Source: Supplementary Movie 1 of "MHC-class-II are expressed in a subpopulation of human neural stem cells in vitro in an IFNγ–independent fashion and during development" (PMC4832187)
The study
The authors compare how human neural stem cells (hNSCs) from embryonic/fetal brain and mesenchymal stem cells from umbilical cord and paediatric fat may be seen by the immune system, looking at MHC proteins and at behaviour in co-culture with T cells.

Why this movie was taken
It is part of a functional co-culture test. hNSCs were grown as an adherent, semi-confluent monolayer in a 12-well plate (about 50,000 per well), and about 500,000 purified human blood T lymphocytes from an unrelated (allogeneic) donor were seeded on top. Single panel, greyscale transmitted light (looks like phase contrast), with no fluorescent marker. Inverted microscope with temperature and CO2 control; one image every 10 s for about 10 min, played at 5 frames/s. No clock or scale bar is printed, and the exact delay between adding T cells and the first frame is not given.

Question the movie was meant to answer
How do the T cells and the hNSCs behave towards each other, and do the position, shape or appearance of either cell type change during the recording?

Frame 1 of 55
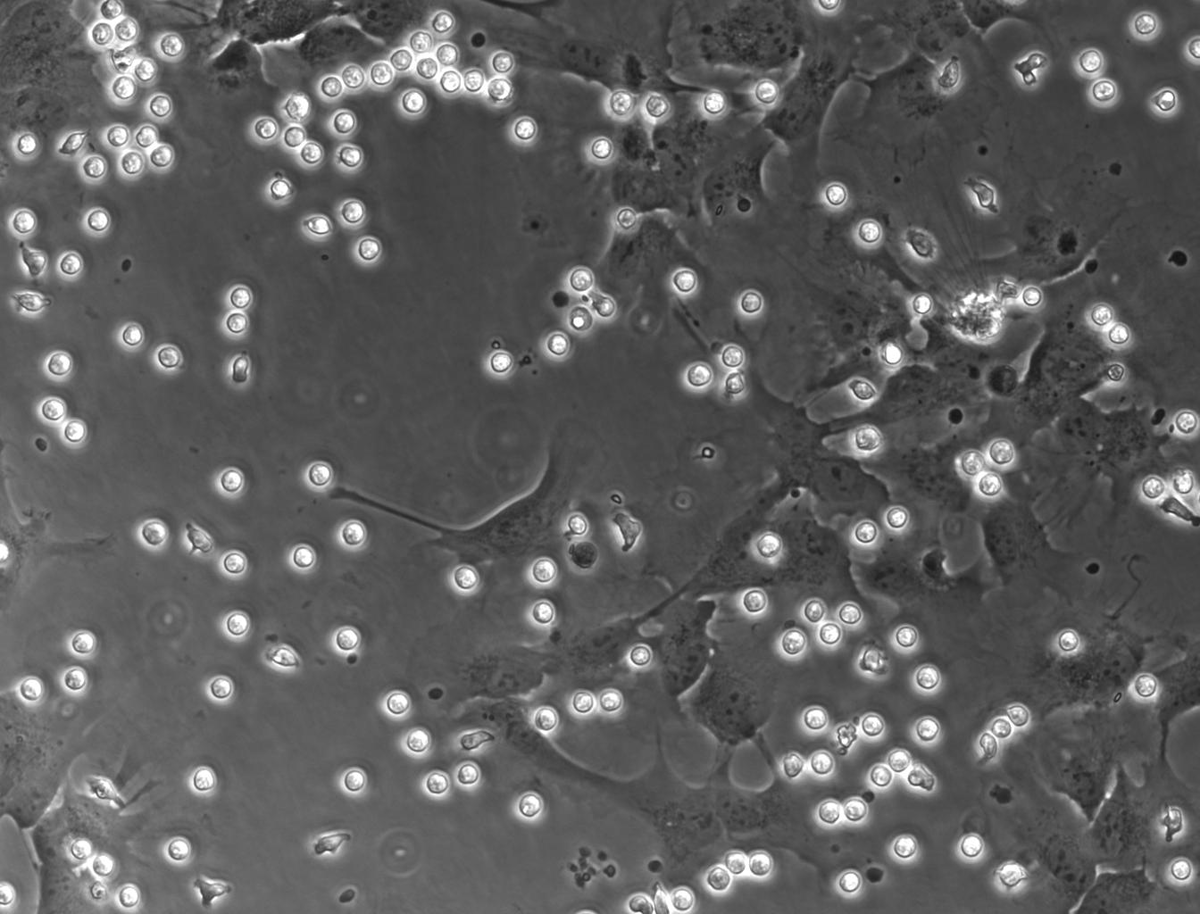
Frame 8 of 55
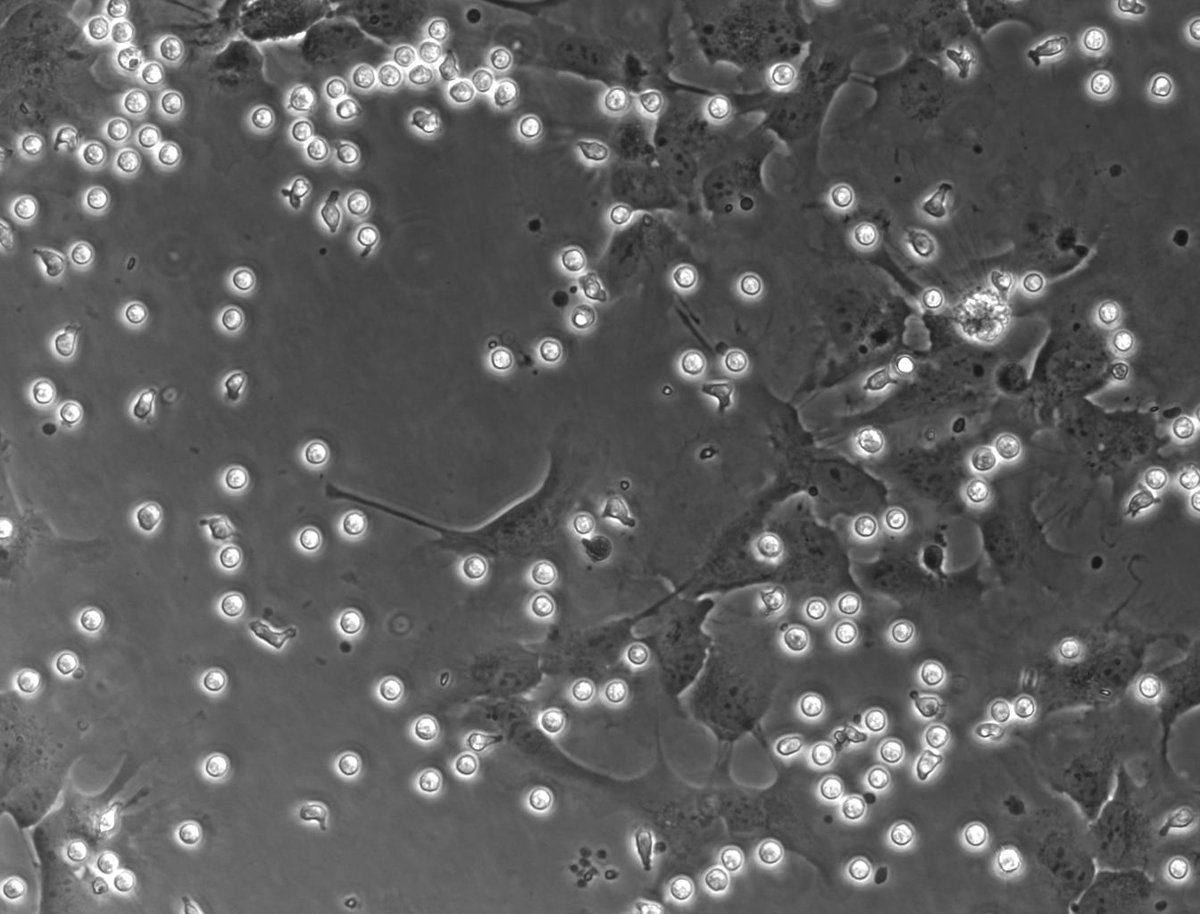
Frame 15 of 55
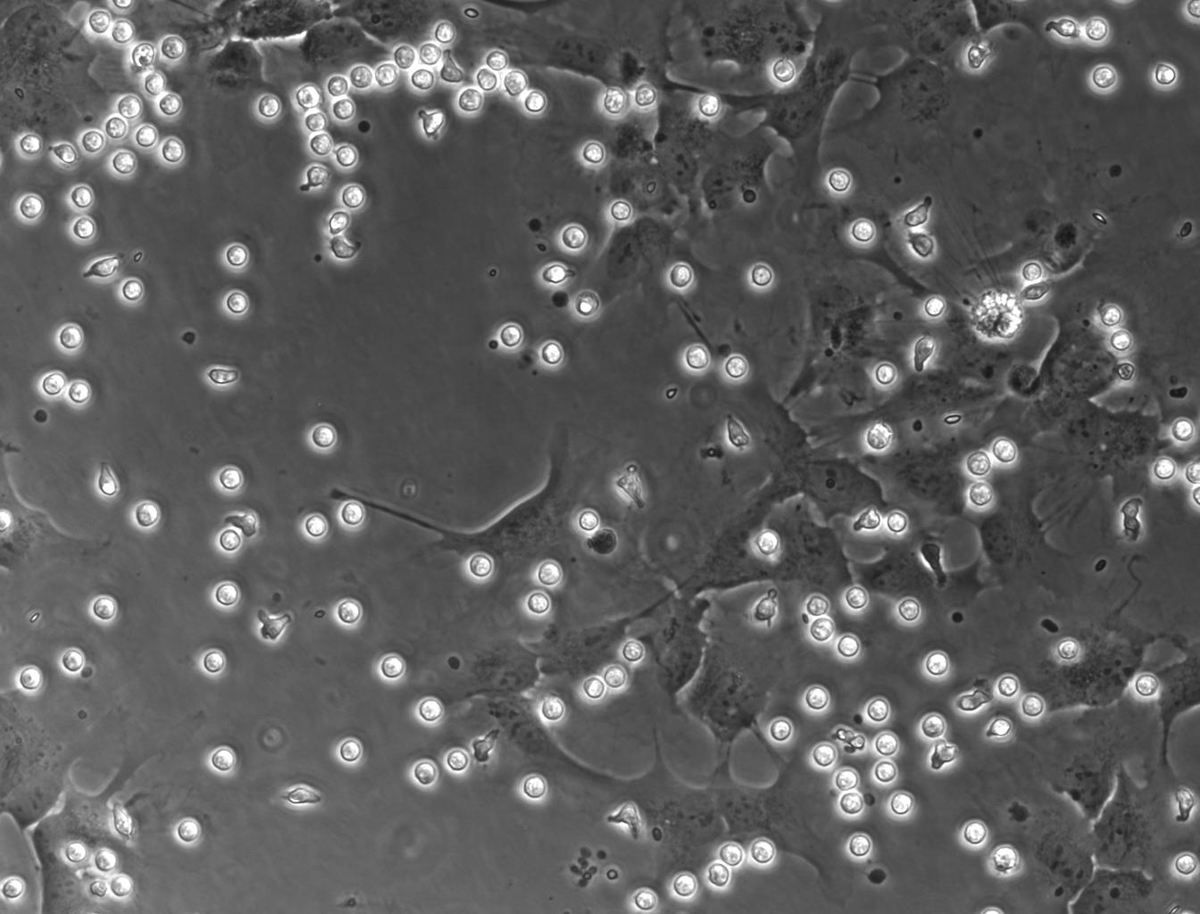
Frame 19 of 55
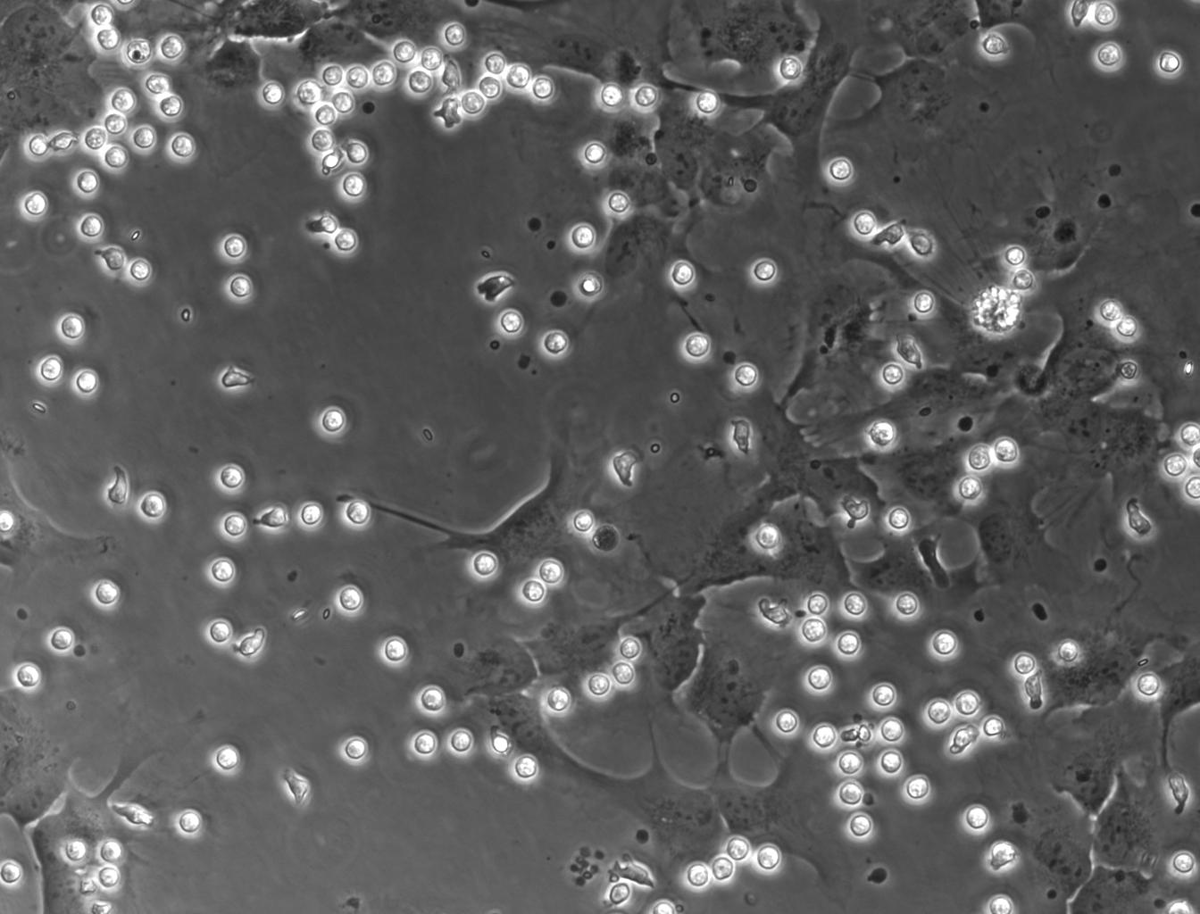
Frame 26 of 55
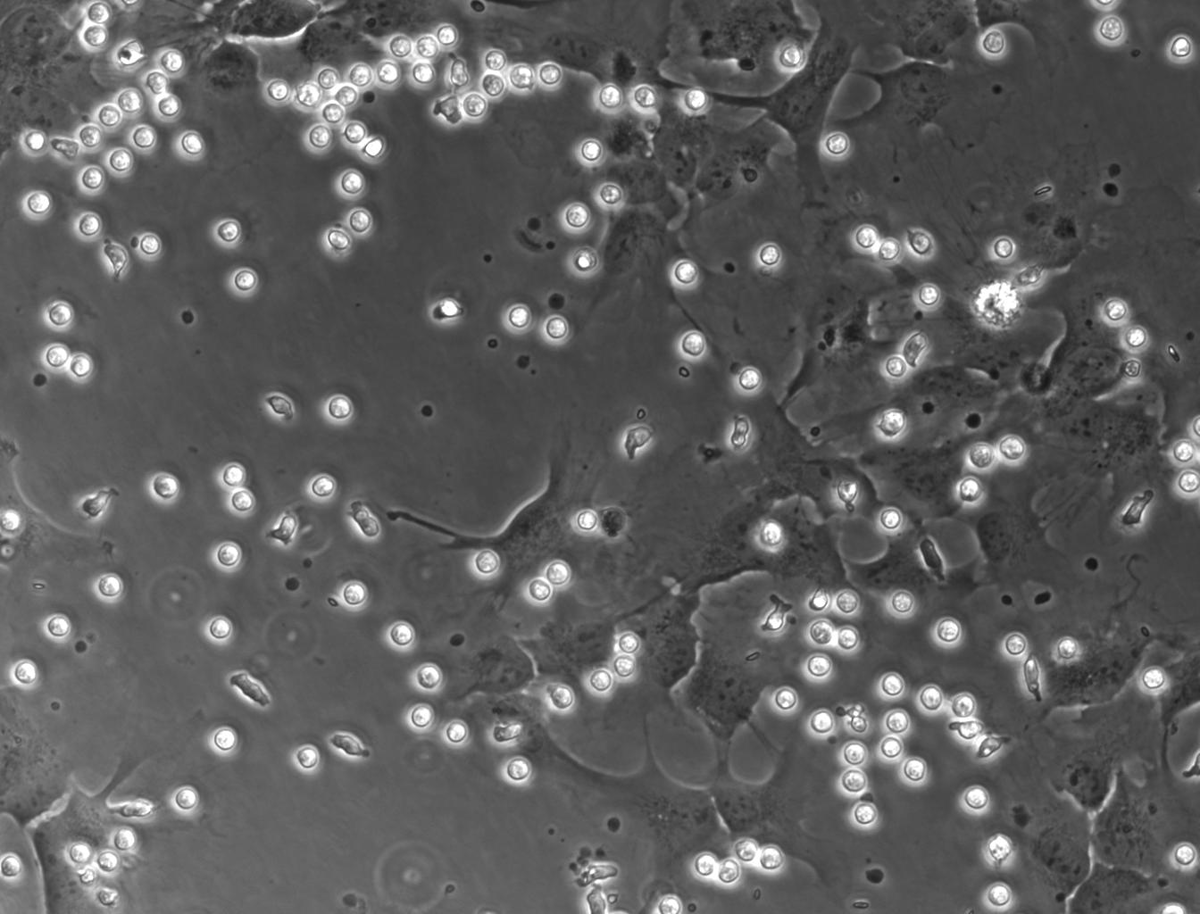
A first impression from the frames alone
A phase-dark, T-cell-sized body changes shape for about 8 min and then abruptly turns pale: possibly a T cell that was under the stem cell and came out. Seen: the body goes from dark blob to teardrop (about 7-15), narrow bar (16-25), spindle (26-36), long-tailed form (39-44) and dark sphere (45-47). It becomes pale and rounded between 47 and 48 and then lobed (53-55). Known: in lymphocyte-endothelium assays, cells above the layer are phase-bright, while those beneath lose their halo and look dark. Inference: this could be a T cell squeezed beneath a stem-cell margin that re-emerged, a kind of contact absent from the notes. Alternatives are a strand of stem-cell cytoplasm between two gaps, a separate T cell arriving, or a change in focal height.

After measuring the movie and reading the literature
Dark crawling cell rounds up and turns bright
A dark, blood-cell-sized body squirmed at the edge of a neural stem cell for nearly eight minutes and then became a pale rounded cell within one 10-second frame, but a crawling cell on bare plastic in a companion movie also switches between dark and pale, so this does not show that it had been under the stem cell.

The decisive test is missing: nothing in this unlabelled, single-plane movie shows whether the body lay under the stem cell. The nearest test that could be run went against that reading.

What is seen is clear, in one event. A dark body the size of a T cell sits at the left edge of a gap in the stem-cell sheet for 47 frames, about 7.7 min. It goes from blob to teardrop, bar, spindle, long-tailed form and dark sphere. Between frames 47 and 48 its pocket holds a pale rounded cell with a halo; core brightness goes from 45 to 144. The field as a whole does not change, and every bright neighbour is still present. In frames 52-55 a dark lobe reappears along the former tail. I take this as one cell changing state, at about 85%. A cell landing from above just as a cytoplasmic lump vanishes is not excluded.

The first reader applied the rule that lymphocytes above a layer are phase-bright and those below phase-dark, which is used on endothelium (PMC3878567). In favour, 8 of 8 hand-picked polarised T cells in frame 1 are paler (0.81-1.02 of background) than this body (0.40-0.73). Its tips also run into stem-cell cytoplasm.

But Movie 2 supplies the control. A cell crawling on bare plastic, with no stem cell above it, is equally dark (0.37-0.46 in frames 183-187), forms tails and teardrops, turns paler at 188-191 and again at 199-202, and darkens from 204. Other bodies on bare plastic are also dark. My first search missed this cell through an unequal averaging box, and I withdraw the statement that no reversal occurs elsewhere. Bright strips flanking our body likewise suggest that its sides faced open medium.

I therefore prefer a leukocyte flattened or wedged beside the stem-cell edge that rounded up (about 50%). Partial covering falls to about 32%. The Movie 2 cell did not become a haloed sphere and may be another leukocyte type, so it does not exclude covering. Cell identity and the cause of rounding are untested.

The source paper reports synapses and stem-cell shrinkage; Figure 4, the supplement and the text passages read do not describe this event. The nearest opened study shows human CD8 T cells migrating and poking beneath astrocytes (PMC8100528). What remains new is at most the stem-cell partner, in one unproved case. Interest is low unless labelled cells and z-stacks show covering.

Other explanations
1. At least partly under the stem-cell margin, then slipped out (the first reader's idea), about 32%, lowered from 60%. For: tips run into stem-cell cytoplasm; darker than 8 of 8 sampled T cells. Against: same darkness and switching on bare plastic; flanking halos; no z information.
2. Inside the stem cell, in a vacuole, about 5%. For: bright rim in 1-6. Against: an open gap adjoins it throughout. Not excluded without z-stacks.
3. Stem-cell cytoplasm lump or strand, with a separate cell arriving at 48, about 9%. For: tail continuous with a strand in 39-47; cells do settle from above. Against: the lump would have to vanish in the same 10 s; no lateral donor is missing.
4. Dying cell, about 2%. The dark sphere near (590,550) stays dark and round; this body deforms and brightens.
5. Focus, exposure or splice, about 2%. Field statistics are flat at 47-48.
Side rival on identity: the body may be a non-T leukocyte such as a monocyte, as may the Movie 2 cell; purity is stated as >98% T cells after adherence depletion.

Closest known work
Nearest opened: PMC8100528 (keyword passages), time-lapse of activated human CD8 T cells on primary human astrocytes: cells migrate underneath astrocytes, poke protrusions under them and glide below the layer. Same: human T cells at an adherent neural-lineage sheet. Differs: astrocytes not neural stem cells, activated CD8 cells, 3D surface reconstruction. What is left as new: at most the partner cell type and one quick dark-to-pale change, with position unproved.
PMC3878567 (passages): counts phase-bright lymphocytes above and phase-dark just below endothelium. Same rule; our Movie 2 control shows it is not safe to carry over to a semi-confluent culture.
PMC8167051 (passages): neutrophils under endothelium are less circular (0.43) than on top (0.74). Different cells.
PMC4319716 (passages): hNSC with allogeneic PBMC; no such behaviour in those passages.
PMC3849145 (passages): CLL and stroma; nothing matching found.
Not opened, listing only: PMC5810271 (T-cell subendothelial crawling), PMC5321563 (lymphocytes inside liver endothelium).

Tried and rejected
Rejected: my earlier use of darkness as support for covering (60%). The bare-plastic control contradicts it. Also withdrawn: the statement that no second brightness reversal exists in any movie; it came from an unequal box size.
Flip search at the strict threshold, equal box: Movie 1, three dark-to-bright hits (a moving T cell, a retracting stem cell, this event); Movie 3, one; Movie 2, two (one crawling cell). At the middle threshold: 8, 13 and 18 hits; those viewed were mostly tumbling discs, arriving cells, drift or stem-cell movement; most of the rest were not viewed. At the loosest: 25, 37 and 41, too unspecific. Bright-to-dark hits included a tumbling disc and stage movement.
Dark-body tracking gave 47 tracks in Movie 1 and 70 in Movie 3, mostly organelles, strands and debris in those viewed; no count of cells under the sheet is given. Area across 47-48 is not comparable because of the halo. I drop the claim that the local stem cell was unaffected: the gap outline changes and stem-cell shape was not measured. Literature searches in checks gave no direct match.

